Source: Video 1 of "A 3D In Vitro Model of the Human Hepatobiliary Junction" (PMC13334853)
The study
The authors co-aggregate primary human hepatocytes, human intrahepatic cholangiocytes (bile duct cells) and supporting mouse 3T3-J2 fibroblasts (2:2:1 hepatocytes:fibroblasts:cholangiocytes) into adult hepatobiliary organoids (aHBOs), and test how they handle bile acids.

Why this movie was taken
It is a live readout of bile acid handling in untreated aHBOs. Organoids were incubated 30 min with 5 µM cholyl-lysyl fluorescein (CLF, green), a fluorescent bile acid analogue, washed, and imaged in suspension on a confocal microscope (20x/0.8). Grey appears to be transmitted light; the blue channel is not explained for this movie. Single panel, many organoids per field. Stills in the paper are labelled 30, 60 and 120 min after incubation with CLF; the frame interval is not stated, and no clock or scale bar is visible in the frames seen.

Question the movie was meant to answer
Where is the CLF signal within the organoids, and how, if at all, does its distribution change over time?

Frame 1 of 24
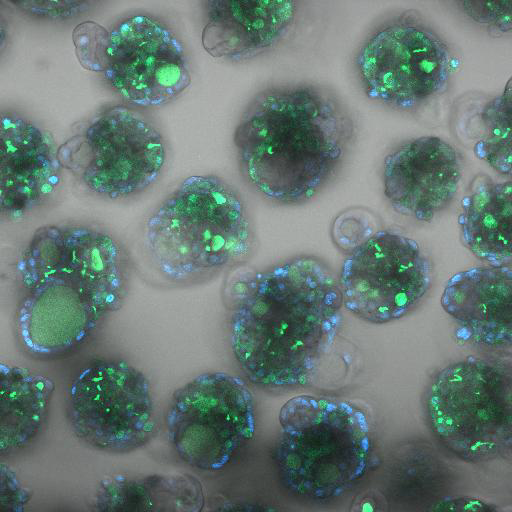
Each organoid packs human hepatocytes, human bile duct cells (cholangiocytes) and mouse fibroblasts into a ball, a small stand-in for the place where hepatocytes hand bile to ducts. In liver, hepatocytes take up bile acids from blood through carriers such as NTCP and OATPs, then pump them through BSEP and MRP2 into canaliculi, the sealed channels between neighbouring hepatocytes, which drain into cholangiocyte-lined ducts. CLF enters by a narrower door, through OATP1B1 and OATP1B3 but not NTCP (PMC12169615), then follows the canalicular route, so the movie asks whether these cells export it, and whether it reaches duct-like cavities.

Export already appears well under way: CLF is concentrated in short, sometimes branched streaks, as expected of canaliculi, over a fainter haze that is probably dye still inside hepatocytes. It also fills rounded cavities, some intensely and some larger ones weakly and evenly. The largest is rimmed by small bodies in the unexplained channel, probably nuclei, so it may be a cholangiocyte-lined lumen, though no lineage marker confirms this. Several thin-walled vesicles bulging from the surface hold little or no CLF, suggesting they are not connected to the export route, or not yet reached. Organoids vary widely, and their dark cores may partly reflect poor light penetration. One frame cannot show whether the faint cavities are filling or draining.

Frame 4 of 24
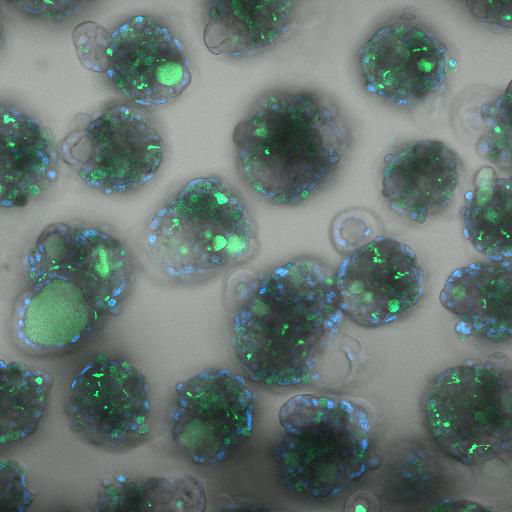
The hepatocytes are losing the CLF they took up, and many canaliculi are losing theirs too, while the largest lumen keeps its dye. The diffuse haze, probably intracellular dye, fades by roughly a quarter across most organoids, and the canaliculus-like streaks that stand out fall by about a third to a half. With the medium dye washed away, export is no longer matched by uptake. Canalicular pumps such as MRP2, perhaps with BSEP, probably carry much of this, although leakage, basolateral efflux into the medium or bleaching would also dim the cells.

The large cavity ringed by probable nuclei holds a constant CLF level while its outline grows by about a tenth. That hints that dye and fluid are still entering together, while some streaks beside it shrink. Transfer from canaliculi is plausible, but no dye is seen crossing, and a wider slice of the same cavity would look alike. Elsewhere, a cavity at an organoid's edge brightens and a surface protrusion now shows CLF; both could partly reflect organoids shifting through the focal plane. The empty ring-shaped vesicle widens its clear center by about a fifth without gaining dye, as expected if its lining secretes fluid but receives no bile acid. Several other surface vesicles also remain nearly empty.

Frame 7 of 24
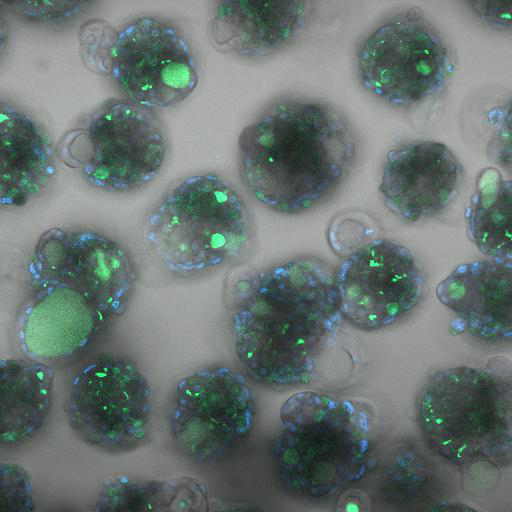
The organoids keep much of the exported CLF enclosed, and cavities of several kinds hold or gain it. The large cavity ringed by probable nuclei widens a little further at similar brightness. If that reflects true growth, its dye content is rising, probably with water following secreted solute, but a different optical slice could also widen it. A small cavity in a neighbouring organoid's bulge brightens too, and the dye-filled surface protrusion noted earlier stays filled, which argues that some outgrowths do connect to the export route. A thin-walled vesicle on another organoid's flank now shows a weak, even CLF fill, although it is also coming into focus. Other vesicles remain empty, including the ring-shaped one, whose clear center keeps widening, so neither time nor swelling alone fills them.

One bright cavity fades steadily while the cavity touching it stays bright and looks rounder. Drainage between them is possible, but their organoid is also shifting, so the fading cavity may simply have left focus. Most canaliculus-like streaks persist, so any emptying of canaliculi is slow or incomplete.

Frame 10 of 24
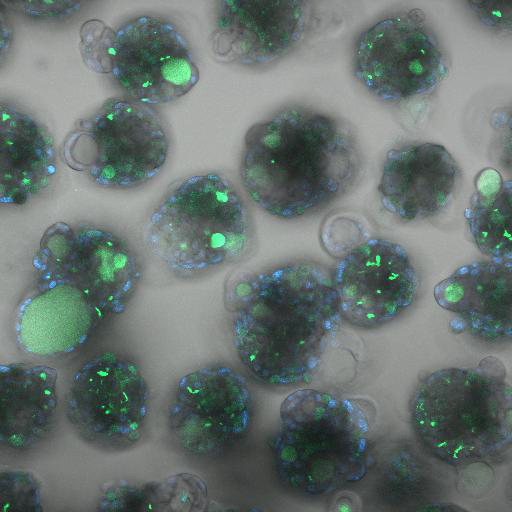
The organoids still hold their exported CLF, and some small outlying cavities probably collect more. The cavity inside one organoid's bulge brightens and sharpens, and a weakly filled vesicle on the surface of a large neighbour becomes a distinct bright spot. Slow delivery through cell-lined connections could explain both, although no channel or moving dye is visible and organoids keep turning through the focal plane. The dye-filled protrusion changes from elongated to round, which could be swelling or simply a different slice through it.

The largest cavity stays about as bright and changes little in size, so the evidence for continued filling weakens; it is clearly not emptying. The ring-shaped vesicle's clear center looks wider but remains dye-free. Fluid secretion without bile acid delivery could do this, but its wall nuclei also blur, pointing to a focus shift.

Canaliculus-like streaks remain bright in many organoids. In one, rounded cavities fade as the neighboring streaks change shape, so rotation explains this at least as well as drainage.

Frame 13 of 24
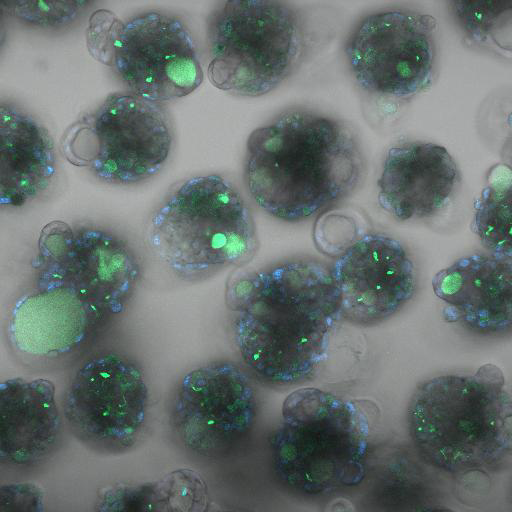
The hepatocyte-derived dye stays enclosed in many places, but the organoids now differ in which spaces keep it. The largest lumen, which had held its CLF level, begins to pale: its signal falls by about 15% while its outline hardly changes. Dilution would need visible swelling, so dye may be leaking or being reabsorbed across the lining, or bleaching. In the organoid with an intensely filled cavity, the opposite happens: the dimmer space touching it brightens steadily while its partner stays bright. Dye could be entering from canaliculi or from the partner, but a shift in the slice could also reveal it. This is the pair noted at frame 7, and its recovery argues against simple, permanent drainage. The rounded cavity in the neighboring bulge also enlarges slightly, so filling remains possible there.

The ring-shaped vesicle is now sharper, with a clear wall and a still wider dye-free center. Its emptiness is therefore probably real, and its lining cells probably enclose a space cut off from bile export.

Canaliculus-like streaks become sparser across the field. One branched streak abruptly becomes shorter and separate, then stays so; that timing suits rotation better than gradual emptying.

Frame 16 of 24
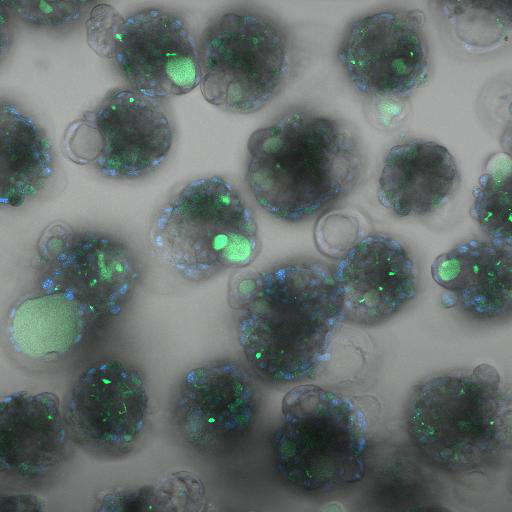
The organoids lose CLF from many canaliculi and from the largest lumen, while a few cavities still gain it. In the touching pair, the dimmer space grows into a rounded, evenly filled cavity while its bright partner stays about as bright. Loss from the partner is therefore not evident, and canaliculi could be the source. The protrusion below another organoid also brightens steadily, so dye may be reaching a further outgrowth. Both cavities also become better defined, so a moving optical slice could explain part of either gain.

Canaliculus-like streaks roughly halve in extent across the field, more than the modest dimming of the probable nuclear dye, so canaliculi may be emptying as well as bleaching. Single losses remain unreliable: a streak beside the ring-shaped vesicle vanishes abruptly at the same step as one in the touching organoid, which points to a shared shift in focus. The small bulge cavity near the largest lumen shrinks and dims, perhaps for the same reason.

The largest lumen pales by a further fifth without swelling, so dilution is an unlikely cause; leakage, reabsorption or bleaching remain. The ring-shaped vesicle stays empty as it widens, so the compartments differ in both filling and loss.

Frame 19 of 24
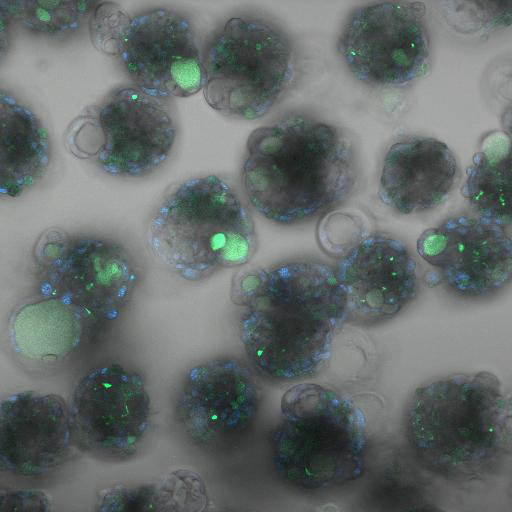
The organoids still hold CLF in some enclosed spaces, and in two of them dye-filled streaks give way to broader cavities. Beside the empty ring-shaped vesicle, a faint rounded cavity becomes larger and better defined step by step while the canaliculus-like streak touching it shrinks. In the organoid attached to the largest lumen, a narrow branched space becomes a wider, lobed one. Canaliculi draining into a cavity, or dilating and joining as fluid follows secreted solute, would look like this. However, no dye is seen crossing, and rotation could bring wider parts of existing spaces into the slice.

The dye-filled protrusion noted at frame 16 dims sharply in one step and blurs, so its earlier brightening was probably a focus effect rather than delivery; rupture or leakage is less likely, though not excluded.

The touching pair stays filled and dims only slightly, whereas the largest lumen loses another quarter of its CLF signal without collapsing or swelling. Bleaching should act on both, so the lumen is probably also losing dye across its stretched lining, slowly rather than by bursting.

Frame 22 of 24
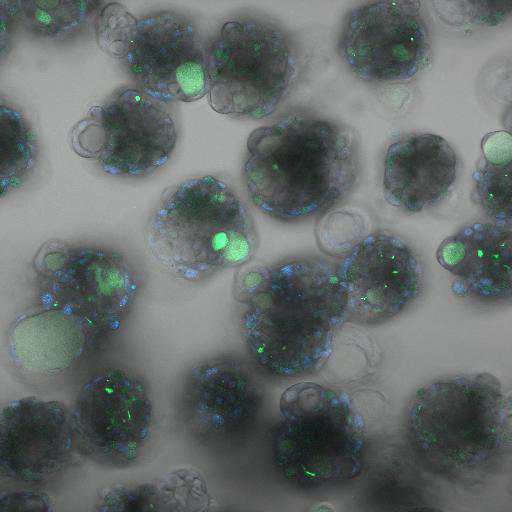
The organoids retain exported CLF unevenly, and the apparent hand-off from canaliculus to cavity noted at frame 19 does not hold up. Beside the empty ring-shaped vesicle, the rounded cavity that had been growing blurs and pales slightly but stays filled, while the streak touching it stands out again. One-way drainage would not reverse like this, so rotation through the optical slice explains that pair better. The lobed space beside the largest lumen also becomes more diffuse.

The largest lumen widens by about a fifth in area and loses about a third of its CLF signal. Fluid entering without matching CLF could explain much of this step, but not the equally steady paling before it, when the lumen did not grow. Slow escape of dye through the lining, reabsorption or bleaching must therefore contribute; nothing suggests collapse or bursting. A dye-filled surface protrusion on another organoid sharpens to show a thin wall around even CLF, supporting a truly enclosed outgrowth.

Canaliculus-like streaks persist in several organoids, so canalicular clearance remains incomplete. The touching pair stays filled and the ring-shaped vesicle dye-free, consistent with lasting compartment barriers there.

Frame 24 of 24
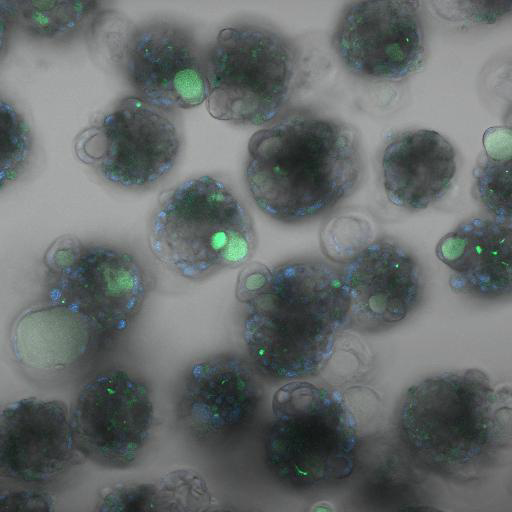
The organoids end the movie with CLF still held in several separate cavities, but with most canaliculi and the largest lumen much depleted. Beside the empty ring-shaped vesicle, the rounded cavity that had blurred by frame 22 looks larger and better defined again, while the streaks touching it vanish and a dye-free vesicle comes back into view next to it. This second reversal shows that neither the earlier blurring nor the return needs real transfer, because the organoid is probably turning through the optical slice. Elsewhere, one organoid loses an elongated canaliculus-like streak while another gains short ones, which also fits changing slices better than coordinated canalicular emptying.

The touching pair and the bulge cavities stay filled. The largest lumen keeps its outline but only about a quarter of its peak CLF signal, a gradual loss with no sign of bursting. Hepatocyte export into canaliculus-like spaces, with retention in some larger cavities and slow loss from others, is therefore the strongest reading of the movie. Hand-off to cholangiocyte-lined lumens remains plausible, and CLF does make this step in mouse liver assembloids (PMC12350178), but proving it here would need lineage markers and tracking of individual organoids in 3D.

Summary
Hepatocytes in these organoids take up CLF, export it into narrow spaces between them, and share an organoid with larger enclosed cavities that also hold it. At frame 1, dye already fills many short, branched canaliculus-like streaks and several rounded cavities over a diffuse, probably intracellular haze. The haze fades fastest by frames 4 to 7, as expected once uptake stops and export continues. Streaks drop early, hold from frames 4 to 10, then become much sparser. Meanwhile some cavities gain dye: the largest lumen grows at a steady CLF level to frame 10, a bulge cavity brightens to frame 13, and the dimmer member of a touching pair, after fading by frames 7 to 10, refills by frame 16. The largest lumen then pales continuously from frame 11 to about a quarter of its peak, without collapsing. Some vesicles never fill, and the ring-shaped one swells while empty. Single streaks and cavities vanish and return as organoids turn, so isolated events are unreliable. No clock is visible, so these times are frame numbers only.

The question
The movie answers where CLF is clearly, and how it redistributes only partly. Frame 1 places it in hepatocyte haze, canaliculus-like streaks and rounded cavities. Comparing frames 1, 13 and 24 shows haze and streaks fading most, so a growing share of the remaining signal lies in cavities, but total CLF signal in the field also falls by about two thirds. The probable nuclear dye dims by about half, so bleaching or focus drift explains part of this; allowing for that much dimming, about three quarters of the streaks still disappear. Transfer from canaliculi to duct-like lumens is plausible, because several cavities gain while streaks lose. In mouse hepatobiliary co-cultures, hepatocytes but not cholangiocytes take up CLF, and it reaches biliary tissue by 6 h (PMC8185093). Here no dye is seen crossing, no marker identifies cholangiocytes, and escape into the medium is not excluded.

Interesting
1. Some surface vesicles stay dye-free to frame 24 while others fill. The ring-shaped one widens its clear center by about three quarters between frames 1 and 16, so fluid secretion may not need bile acid delivery. Such vesicles may be cysts unconnected to canaliculi. I am confident of the emptiness, moderately of the swelling, because slices change. Staining tracked vesicles for CK7, ZO-1 and MRP2 in 3D, with a CFTR inhibitor, would test this.

2. Several filled cavities also grow, such as the intensely bright one near an organoid's edge, which enlarges by about half in area between frames 1 and 16 and becomes paler after frame 10. Secreted solute may draw in water and dilute the dye. Confidence is moderate. Volumes from z-stacks with forskolin, or with CFTR or MRP2 inhibitors, would test it.

3. Cavities lose CLF at different rates. From frame 10 to 24 the largest lumen loses about three quarters of its signal, the bright edge cavity and the bulge cavity about 40%, while the dimmer member of the touching pair ends brighter. Dilution cannot explain the lumen, which did not grow while it lost half its signal between frames 10 and 19, and uniform bleaching cannot explain the differences. Leakage through a thin, stretched wall or cholangiocyte uptake could. Confidence is moderate for real dye loss and low for the route. Sparsely illuminated controls would measure bleaching, CLF in the medium would reveal leakage, and ASBT inhibition would test reabsorption, if ASBT carries CLF.

